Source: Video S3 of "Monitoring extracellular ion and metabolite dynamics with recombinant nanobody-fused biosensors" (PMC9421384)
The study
The authors fuse FRET biosensors for K+, pH or glucose to nanobodies, purify them as recombinant proteins, attach them to the outside of living cells, and test them as reporters of the extracellular fluid.

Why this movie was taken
It tests the glucose sensor, SPOT-Nb-FLII. Live HEK293 cells transiently expressing a GPI-anchored SPOT-tag on their plasma membrane were incubated with the sensor, which binds the tag through its nanobody, then washed. FLII carries a split glucose-binding domain (MglB) with ECFP as FRET donor and EYFP as acceptor. Cells were perfused with buffers of different glucose concentration, from 0 to 100 mM; the current buffer is printed at top left. Single widefield view. Colour is not a dye but the FRET/CFP emission ratio, pseudo-coloured from blue (lowest) to red/white (highest). The printed clock (min:s) runs from 00:00 to 16:42, so about 3 s per frame if evenly spaced. Scale bar 20 µm.

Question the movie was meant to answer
Does the FRET ratio of the surface-bound sensor depend on extracellular glucose, and if so at which concentrations, how fast, and how uniformly across cells?

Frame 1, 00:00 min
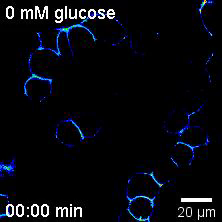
HEK293 cells carry the glucose sensor on their outer surface: each transfected cell displays a GPI-anchored SPOT-tag on the outer leaflet of its plasma membrane, and the nanobody of SPOT-Nb-FLII grips that tag, holding the sensor in the extracellular fluid. When glucose enters the cleft of the MglB domain, the protein changes conformation and shifts ECFP and EYFP relative to each other. In related FLII sensors this raises FRET, with half-saturation reported near or below 1 mM, so the steps up to 100 mM should probably reach saturation. Because the sensor faces the bath, its response should follow perfusion and diffusion rather than glucose uptake or metabolism.

The sensor is now in its glucose-free state, and most labelled membrane reads in the low part of the ratio scale. Signal outlines the rounded, clustered cells while their interiors stay dark, which fits surface-bound sensor with little visible internalisation. Labelling is patchy, as expected from transient expression. Cell–cell contacts and junction corners read somewhat higher than free edges. With no glucose supplied, this is unlikely to mean local glucose; two apposed membranes probably contribute more sensor there, making the ratio less dominated by background. Each membrane is therefore best compared with its own baseline.

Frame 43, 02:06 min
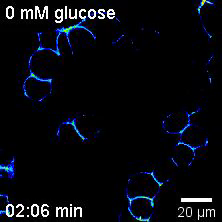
The sensor stays in its glucose-free state through this first two minutes: free membranes keep their low ratio with no sustained rise across the cells, so the baseline is steady enough to judge later steps against. Signal still follows the cell outlines and the interiors stay dark, giving no sign of much endocytosis of the GPI-anchored tag with its sensor. A few junction corners read slightly higher, but free edges do not follow, so more overlapping membrane there is likelier than ligand binding.

The cells themselves are moving. In the isolated central pair, the shared contact first bows toward the right-hand cell, is straight by about 00:40, then bends about 1 µm into the left-hand one. In the lowest pair, the contact bowed up into the larger cell relaxes from roughly 2 to 1 µm of bow. A contact's curvature reflects the balance of pressure and cortical tension between neighbours, so those balances probably shifted, perhaps through actomyosin activity; a cell shifting or tilting could contribute. The central left cell's lower rim also fades; its sensor reads close to the display cutoff, so a slight tilt, focus change or signal loss would hide it. None of this indicates a glucose response.

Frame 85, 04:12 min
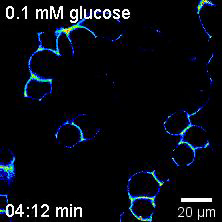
The surface-bound sensor now responds to glucose: at 0.1 mM some MglB domains probably bind sugar and shift ECFP and EYFP into a higher-FRET arrangement. The ratio stays near baseline through 03:21, though the buffer label switched at 03:00, has barely risen by 03:30, then climbs clearly by 03:51 and changes little by 04:12. This lag of about half a minute probably reflects buffer exchange more than binding. Separate clusters rise together, within a few seconds of each other, on free edges as well as contacts, which points to glucose in the bath rather than cell-by-cell metabolism. Most membranes remain mid-scale or lower, consistent with partial occupancy and a submillimolar affinity.

In the central pair, the contact reverses again and bows into the right-hand cell by 02:48, still in glucose-free buffer, so glucose did not trigger this shift in the force balance; the bow then deepens to about 2 µm by 04:12. The left cell's lower rim reappears as the ratio rises, which fits sparse sensor lying near the display cutoff.

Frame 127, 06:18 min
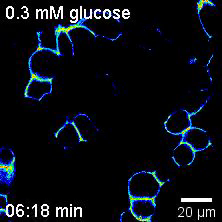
The sensor gives a second, graded response: raising glucose from 0.1 to 0.3 mM probably fills more MglB sites and moves more sensors into the higher-FRET arrangement. At 0.1 mM the signal eases back a little from its 04:12 peak in most clusters, perhaps through focus or delivery. It barely changes at 05:15, just after the switch at 05:00, climbs by 05:57 and is similar at 06:18. The rise again starts about 30 s after the switch, fitting buffer exchange. Separated clusters rise together; contacts reach the upper-middle scale while many free edges stay low to middle. Their different baselines mean this gap need not reflect different glucose levels, and the sensor appears to have range left.

In the central pair, the bowed contact straightens by about 05:36, the left cell's upper free edge flattens and the right cell's cap rounds up, probably as cortical tension or pressure shifts again. The lowest pair's contact, bowed since the start, is also nearly straight by 05:15. The central left cell's lower rim fades again at 0.1 mM and stays faint, as expected for sparse sensor close to the display cutoff, where a small dip or tilt is enough to hide it.

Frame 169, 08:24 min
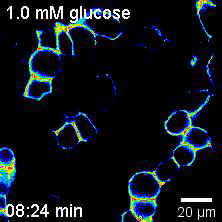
The sensor makes its largest visible rise so far: at 1.0 mM glucose more MglB sites are probably occupied, pushing more ECFP–EYFP pairs into the higher-FRET arrangement. The ratio holds its 0.3 mM plateau through 07:21, despite the switch by 07:00, then climbs by 07:42 and 08:03 and is nearly level by 08:24. All clusters rise together: contacts approach the top of the scale and free edges reach the middle, so the response is shared despite unequal baselines. A step this large suggests half-saturation near this range, but only higher glucose can show whether the sensor is full.

Faint membranes now appear, including a cell bridging two clusters and the central left cell's lower rim. Their return with the ratio supports sparse sensor near the display cutoff, lifted by higher FRET, over loss of focus. Low-ratio halos inside the rims are probably out-of-focus membrane signal, not endocytosed sensor. The central right cell's cap becomes more angular, another shape change.

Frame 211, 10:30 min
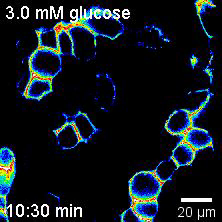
The sensor is still not full at 1 mM: raising glucose to 3.0 mM probably loads more MglB sites and adds another clear FRET increase, though on the strongly labelled outlines it is smaller than the 1 mM step. The ratio keeps its 1.0 mM plateau through 08:45 and barely differs at 09:06, just after the switch, or at 09:27. It then climbs by 09:48 and is close to level between 10:09 and 10:30, the same exchange-like delay as before. Separate clusters again rise together. Several contacts now reach the top of the scale, where the display may hide further gain, so free edges, now mostly at mid-scale or above, are the better test of saturation. A smaller gain on this step than on the last fits half-saturation at or just below 1 mM; a related FLII sensor has a dissociation constant of about 0.9 mM (PMC5997345), which would take occupancy from about 53% to 77%.

Weakly labelled cells, including the one bridging two clusters, show fuller outlines as their sensor clears the display cutoff. Halos inside the rims deepen with the same step, fitting out-of-focus surface sensor better than endocytosis. The central pair's contact stays nearly straight.

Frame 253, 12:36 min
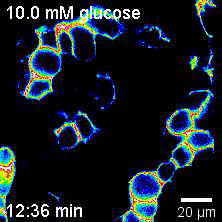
The sensor is approaching saturation: 10 mM glucose probably fills many of the remaining MglB sites, but the FRET gain looks smaller than in the previous two steps. The ratio holds its 3 mM plateau through 11:12, just after the switch, starts up by 11:33, is clearly higher by 11:54 and levels off by about 12:20. Free edges on strongly labelled cells in separate clusters move from mid-scale toward its upper part, so the shrinking gain is not only contacts hitting the display ceiling. Diminishing returns fit one-site binding with half-saturation near 1 mM, where occupancy would rise only from about 75% to 90%.

The weakly labelled bridging cell now shows a nearly complete, rounder outline. In the cluster beside it, the uppermost cell's outer edge draws inward by about a micrometre, leaving a faint trace outside that may be a retraction fibre. Its outlined area does not fall, and most well-labelled neighbours change by only a few percent, so this is probably local cortical remodelling rather than osmotic shrinkage.

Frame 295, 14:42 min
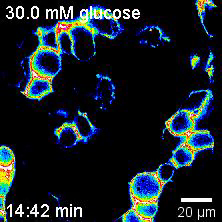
The sensor now looks close to full: tripling glucose to 30 mM brings at most a small FRET gain. Ratios hold through the switch by 13:18; afterwards rims on several strongly labelled cells brighten slightly while others stay level. That is the plateau expected for a site half-filled near 1 mM, where occupancy would rise only from about 91% to 97%. Contacts already at the display ceiling cannot test this.

The cells respond more than the sensor does. From about 14:00, most measured cells draw in together: by 14:42 several outlines lose roughly 5–8% of their area, and the central pair's left cell, now rounder, about 15%. Nothing comparable followed the 10 mM step. The delay after the switch is close to the sensor's own exchange lag, so osmotic water loss is the likeliest cause: 20 mM extra glucose, if uncompensated, would pull out water, though ordinary contraction remains possible. The thin strand beside the chain's top cell was already there and becomes clearer. On that cell's other side, at its junction with a neighbour, a small dark opening framed by sensor appears around 14:00; a gap between parting membranes or a bleb is possible. Halos inside rims deepen with little rim gain, so more sloping, out-of-focus membrane probably contributes, beyond FRET alone.

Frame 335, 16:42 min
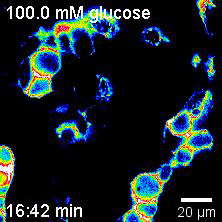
The sensor is full, or nearly so: 100 mM glucose brings no clear shared FRET step. With half-saturation near 1 mM, occupancy would rise only from about 97% to 99%. Rims stay level or dip, so the useful range here is roughly 0.1 to 10 mM, with membranes responding together at a speed probably set by buffer exchange.

The cells now respond strongly. Little changes through 15:21, soon after the switch, but from about 15:42 outlines shrink in every cluster and keep shrinking to 16:42. Since 10 mM, large cells have lost about a sixth to a quarter of their outlined area, and the small chain cells and the central pair's left cell about a third. The weakly labelled central cell narrows too, and the large open-sided cell in the upper cluster loses its lower rim. The same lag after a larger step favours osmotic water loss, if the added 70 mM was uncompensated.

Signal spreads across several cell interiors without a matching rim gain. Shrinking cells probably wrinkle and settle, bringing surface membrane into view; endocytosis cannot be excluded. The dark opening at the junction beside the chain's top cell widens to about 4 µm. It lies outside that cell and is probably a gap between membranes pulled apart, or a bleb, rather than an endosome.

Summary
HEK293 cells hold SPOT-Nb-FLII on a GPI-anchored tag facing the bath. Glucose binding to MglB shifts ECFP relative to EYFP and raises FRET. In glucose-free buffer (to 03:00) the ratio stayed low and steady. It then rose stepwise: at 0.1 mM (by 03:51), 0.3 mM (by 05:57), 1 mM (07:42–08:24), 3 mM (09:48–10:30) and, less strongly, 10 mM (11:33–12:20). Each step levelled off, apart from a slight sag at 0.1 mM, and separate clusters rose together, so the sensor was reading the shared bath rather than each cell's metabolism. At 30 mM rims gained little and at 100 mM no clear shared rise appeared, as expected if the binding sites were nearly full.

The cells then became the main responders. Most measured cells drew in from about 14:00, many outlines losing 5–8% of their area, and shrank much further from 15:42 in 100 mM. Osmotic water loss is the likeliest cause if the added sugar was uncompensated. Contact curvature had already shifted in two cell pairs in glucose-free buffer, so cortical remodelling did not need glucose.

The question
Partly, though the dependence itself is clear. The ratio rises with glucose from 0.1 to 10 mM: compare 00:00, 04:12, 08:24 and 12:36. On strongly labelled outlines, half of the total displayed rise is reached between 0.3 and 1 mM, close to the dissociation constant of about 0.9 mM reported for a related FLII sensor (PMC5997345). This is only an estimate: the display hides the lowest ratios and saturates at contacts, and shrinking cells make the top of the curve less certain. Rises begin about 30 s after each switch, are half complete by 35–45 s and mostly finish within 45–90 s, probably limited by buffer exchange, so binding speed is not resolved. Timing is uniform across clusters to within several seconds, but absolute ratios are not: contacts read above free edges even without glucose. With no return to zero glucose, reversibility is untested. The mostly flat plateaus argue against steady drift or bleaching.

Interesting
1. Cells shrink at high glucose (14:00 onward; 12:36 against 16:42). Large cells lose about a sixth to a quarter of their outlined area and small ones about a third, while the 10 mM step brings no shared shrinkage. Osmotic water loss is likely, since the response grows with the larger step and follows the sensor's own exchange lag, but its cause is unproven. Mannitol at equal osmolarity should reproduce it; glucose replacing an inert osmolyte should abolish it.

2. Signal spreads inside rims as glucose rises and is strongest at the end. Out-of-focus surface membrane, lifted above the display cutoff by higher FRET, probably explains most of it, with shrinkage adding to it. In the same study's films of the K+ and pH sensors, the signal across cell interiors likewise follows the bath, rising with K+ and falling in acid, which fits surface sensor better than endocytosis. A separate oddity is the dark opening about 4 µm wide beside the top cell of the right-hand chain, visible from about 14:00. It lies at a junction and may be a gap between parting membranes or a bleb. Confocal imaging would settle both, as would stripping surface sensor by cleaving the GPI anchor with phospholipase C.

3. Contacts read higher than free edges, even at zero glucose. Background weighting by two apposed membranes is likelier than trapped glucose or a different sensor environment, with moderate confidence. Background-corrected ratios, a glucose-insensitive FLII mutant and contacts with only one labelled partner would test this.

